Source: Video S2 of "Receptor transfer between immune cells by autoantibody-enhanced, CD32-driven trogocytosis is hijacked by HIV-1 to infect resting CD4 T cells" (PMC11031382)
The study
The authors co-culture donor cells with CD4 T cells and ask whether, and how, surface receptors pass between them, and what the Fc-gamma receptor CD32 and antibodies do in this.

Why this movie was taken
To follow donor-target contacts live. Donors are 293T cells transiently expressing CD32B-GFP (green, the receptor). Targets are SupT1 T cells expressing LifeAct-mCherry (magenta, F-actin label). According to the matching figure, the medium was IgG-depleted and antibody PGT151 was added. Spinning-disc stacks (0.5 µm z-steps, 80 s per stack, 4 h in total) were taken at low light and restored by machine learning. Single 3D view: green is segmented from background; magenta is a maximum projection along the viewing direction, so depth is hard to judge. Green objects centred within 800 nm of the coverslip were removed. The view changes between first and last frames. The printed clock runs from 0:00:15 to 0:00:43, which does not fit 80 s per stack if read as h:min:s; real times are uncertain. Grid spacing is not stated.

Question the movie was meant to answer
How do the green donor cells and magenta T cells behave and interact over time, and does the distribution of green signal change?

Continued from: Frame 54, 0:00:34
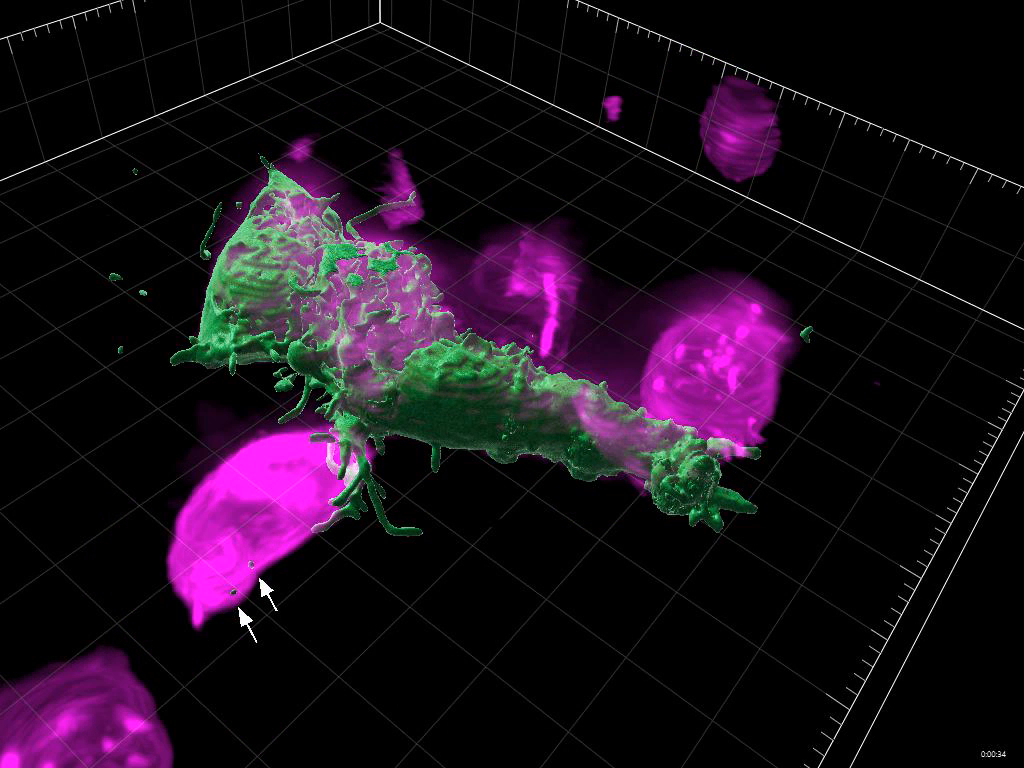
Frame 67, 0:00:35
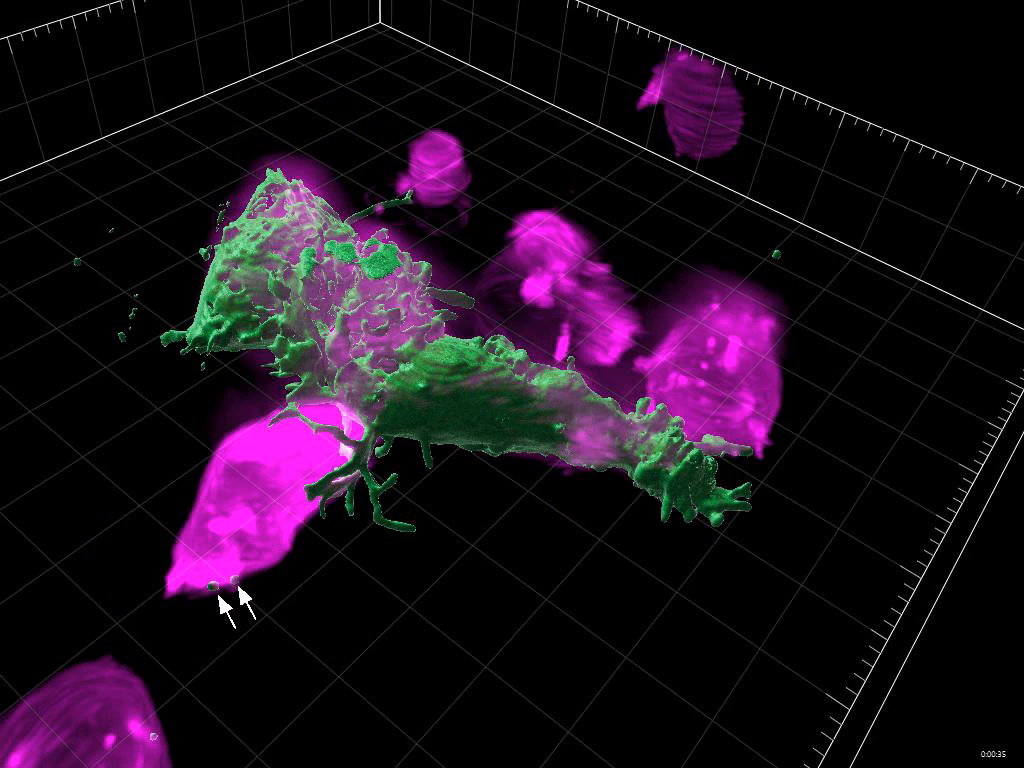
The T cell keeps its hold on the donor while its rear carries the two CD32B-GFP specks along. Its front narrows and pushes toward the base of the donor's side process, and its rear changes from a thin tip to a broader, F-actin-rich end. Both specks sit at that rear margin here and from above in the companion overview, so they follow the cell through a change of shape, as expected for attached or internalised cargo. Donor fingers rearrange into a branched network over the front, still continuous with the donor, so contact persists without visible detachment.

The original speck-carrier, now further off, again shows its own speck. Three specks are therefore visible at once, so the arrowed pair cannot simply be that one speck handed over whole, although part of its material could have been passed on.

Beside the compact lobe, a detached strand gives way to rows of tiny CD32B-GFP beads, probably thin membrane fragmenting, though segmentation could break it up. Behind the donors, T cells remodel strongly, and one rounds up near the tip of a donor process.

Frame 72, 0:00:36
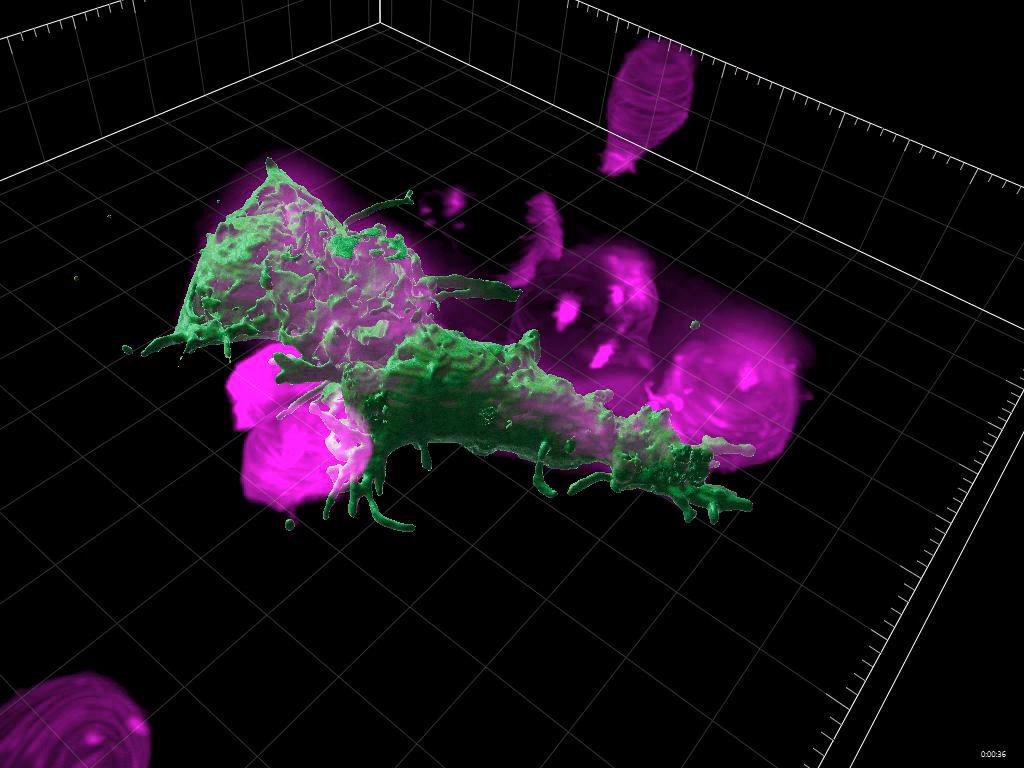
The T cell pulls its body in against the donor instead of leaving, so the contact broadens. Its long rear retracts, and a rounded body with a strongly LifeAct-positive lobe now sits beside the donor, probably through actomyosin contraction while the front holds on. From above, in the companion overview, body and lobe are continuous behind the donor fingers, so this is one cell whose F-actin-rich front is extending along the donor edge toward the compact lobe.

Donor fingers become a ragged CD32B-GFP-bearing sheet over the T cell's near edge, and a thicker forked process lies across the lobe. More membrane is therefore available for transfer, though it remains joined to the donor.

Only one speck is now resolved, just beyond the retracted rear beside a faint LifeAct-positive tail. It may be tethered there, which favours surface attachment over uptake, or have been left behind; the other may have merged with it, become hidden or been lost. The distant T cell's speck is not resolved in this stack either, so these tiny objects can drop out of view even when their cell is plainly visible.

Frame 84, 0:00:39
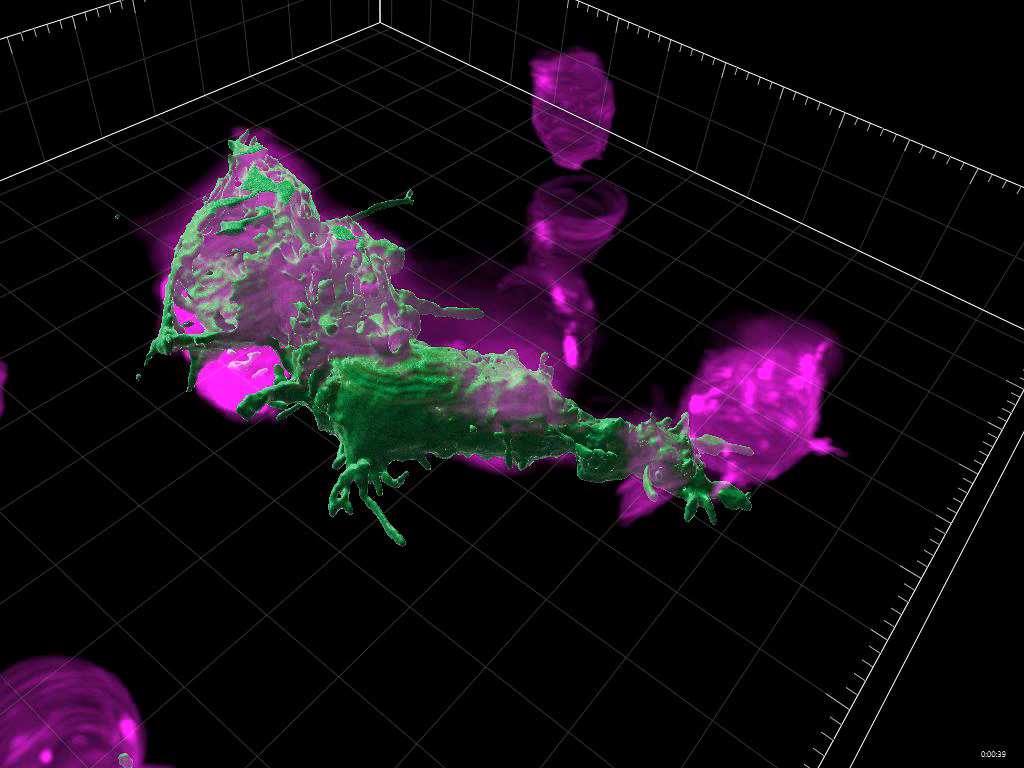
The T cell burrows in against the donors instead of leaving, over about 4 minutes. Its two lobes first merge into one compact body in the notch between the donors. It then slides beneath the overhanging edge of the compact lobe until only a rounded part and an edge patch show; from above, in the companion overview, it is already visible on both sides of that edge, so it is probably squeezing under it. The donor edge arches there, perhaps lifted or pulled as the T cell passes, while fingers once draped over it rearrange into branched clusters.

Midway, two arrowed CD32B-GFP specks lie within the T cell's outline, clear of the donor fingers, and specks also lie on it from above. If these are the earlier pair, they followed the retracting body and were not left behind, which favours attachment or uptake. They then disappear from view with the cell, so their fate is unknown, and detachment from the donor remains unseen.

The distant T cell again has a speck at its margin, so it has kept its receptor. Behind the donors, another T cell becomes narrow and cup-ended, and a pointed LifeAct-positive process emerges beneath the arm's tip.

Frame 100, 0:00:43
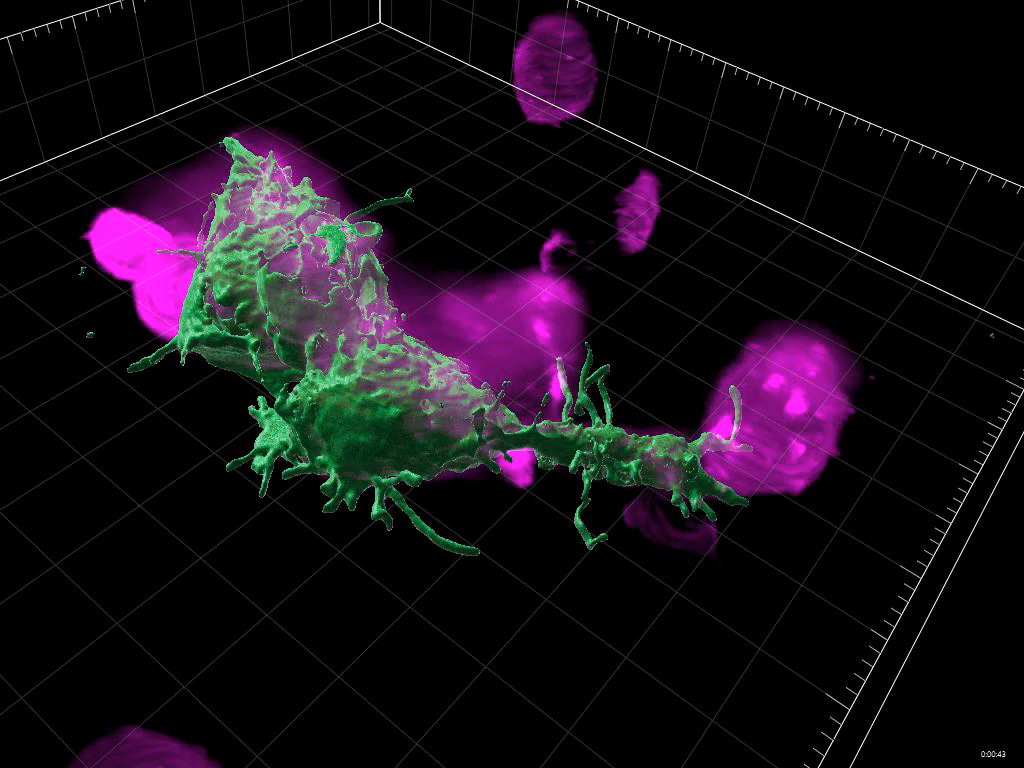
The T cell passes beneath the compact donor lobe and comes out along its outer flank, but it does not let go. It clears the notch early, swells into a rounded body beyond the donor edge, then stretches into two lobes joined by a waist. The companion overview shows one continuous cell, with the front lobe reaching away and the rear body still pressed against the donor. It is probably squeezing out and probing forward while its rear stays attached.

A thin CD32B-GFP-bearing process still reaches its waist, so separation is incomplete. One stack before the end, two faint CD32B-GFP specks lie within the rear body, in this view and from above. They may be the arrowed pair, carried through the passage, but they are not resolved in the last stack and cannot be followed continuously. Other specks near this cell lie outside its outline, and similar ones were already beside the donor, so those do not prove transfer.

Once the T cell leaves the notch, the donor fingers there gather into a webbed cluster. The arm narrows and sprouts long, filopodia-like processes, probably through local retraction and actin-driven protrusion; one overlaps the now rounder T cell at its tip. The donors still hold nearly all the receptor.

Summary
CD32B-GFP marks receptor-bearing membrane on the 293T donors, while LifeAct-mCherry shows F-actin in motile SupT1 T cells. Each clock second corresponds to one 80-second stack: the companion overview shows the same scene, with the same specks marked, at 45 min 20 s when this clock reads 0:00:34. The movie therefore covers about 37 minutes, and most pauses at 0:00:31–0:00:34 are changes of view on a single stack. From 0:00:15 to 0:00:26, a rounded donor, probably fresh from division, re-spreads along its retraction fibres. One T cell carries a CD32B-GFP speck from 0:00:16 to 0:00:42, about 35 minutes, though the speck drops out of some stacks.

At 0:00:33, a second T cell swings its F-actin-rich front onto a branched donor process, and donor fingers extend over it. Two arrowed specks appear at its rear at 0:00:34 and stay there at 0:00:35. The cell pulls in against the donor (0:00:36), squeezes beneath its edge (0:00:39) and emerges along the outer flank, still pressed against it (0:00:43). The T cell probably took, or already carried, small pieces of donor membrane through trogocytosis, vesicles or broken processes. The donors keep nearly all the receptor.

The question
Partly. T cells make dynamic contacts with donor processes (0:00:33–0:00:36), supported by two viewing angles, and CD32B-GFP specks accompany two T cells. Both views place the arrowed pair on its cell at 0:00:34 and 0:00:35, and two specks lie on that cell again at 0:00:38 and 0:00:42. This supports small-scale transfer; the authors mark only four such events in the 4-hour overview. However, no speck is seen detaching from the donor, the pair cannot be followed without gaps, and a T cell that already carried a speck touched the same rear end just before. Several other apparent associations, such as the fragment over an outlying T cell at 0:00:31, are superposition, because the overview shows a gap. Attachment cannot be separated from uptake. Without a condition lacking antibody or receptor, the movie cannot show what PGT151 or CD32B contributes.

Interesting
1. Donor processes may shed receptor-bearing membrane. A hooked process disappears leaving a fragment (0:00:33), and beads replace a strand (0:00:35). The long-term speck-carrier lay beside a large free fragment when its speck was first seen (0:00:16), so T cells might collect receptor without touching a donor. Moderate confidence in shedding, low in collection; segmentation could break thin strands. Test with raw volumes, a second membrane dye, and T cells given donor-free fragments.

2. Specks sit at the T cell's rear (0:00:34–0:00:35). Cortical flow may sweep captured membrane backward, within one 80-second step. Low to moderate confidence, since rearward travel was not seen. Test by faster 3D tracking, inhibiting myosin II, and using surface-only anti-GFP staining, provided GFP's membrane side makes it accessible, or a pH-sensitive tag.

3. A T cell squeezes under a donor, whose edge arches (0:00:39–0:00:43). Such confinement could enlarge contact and shear off membrane. Moderate to high confidence in the passage, low in its effect on transfer. Test with full-volume imaging of both membranes, comparing receptor gain after passage with gain after side contact.

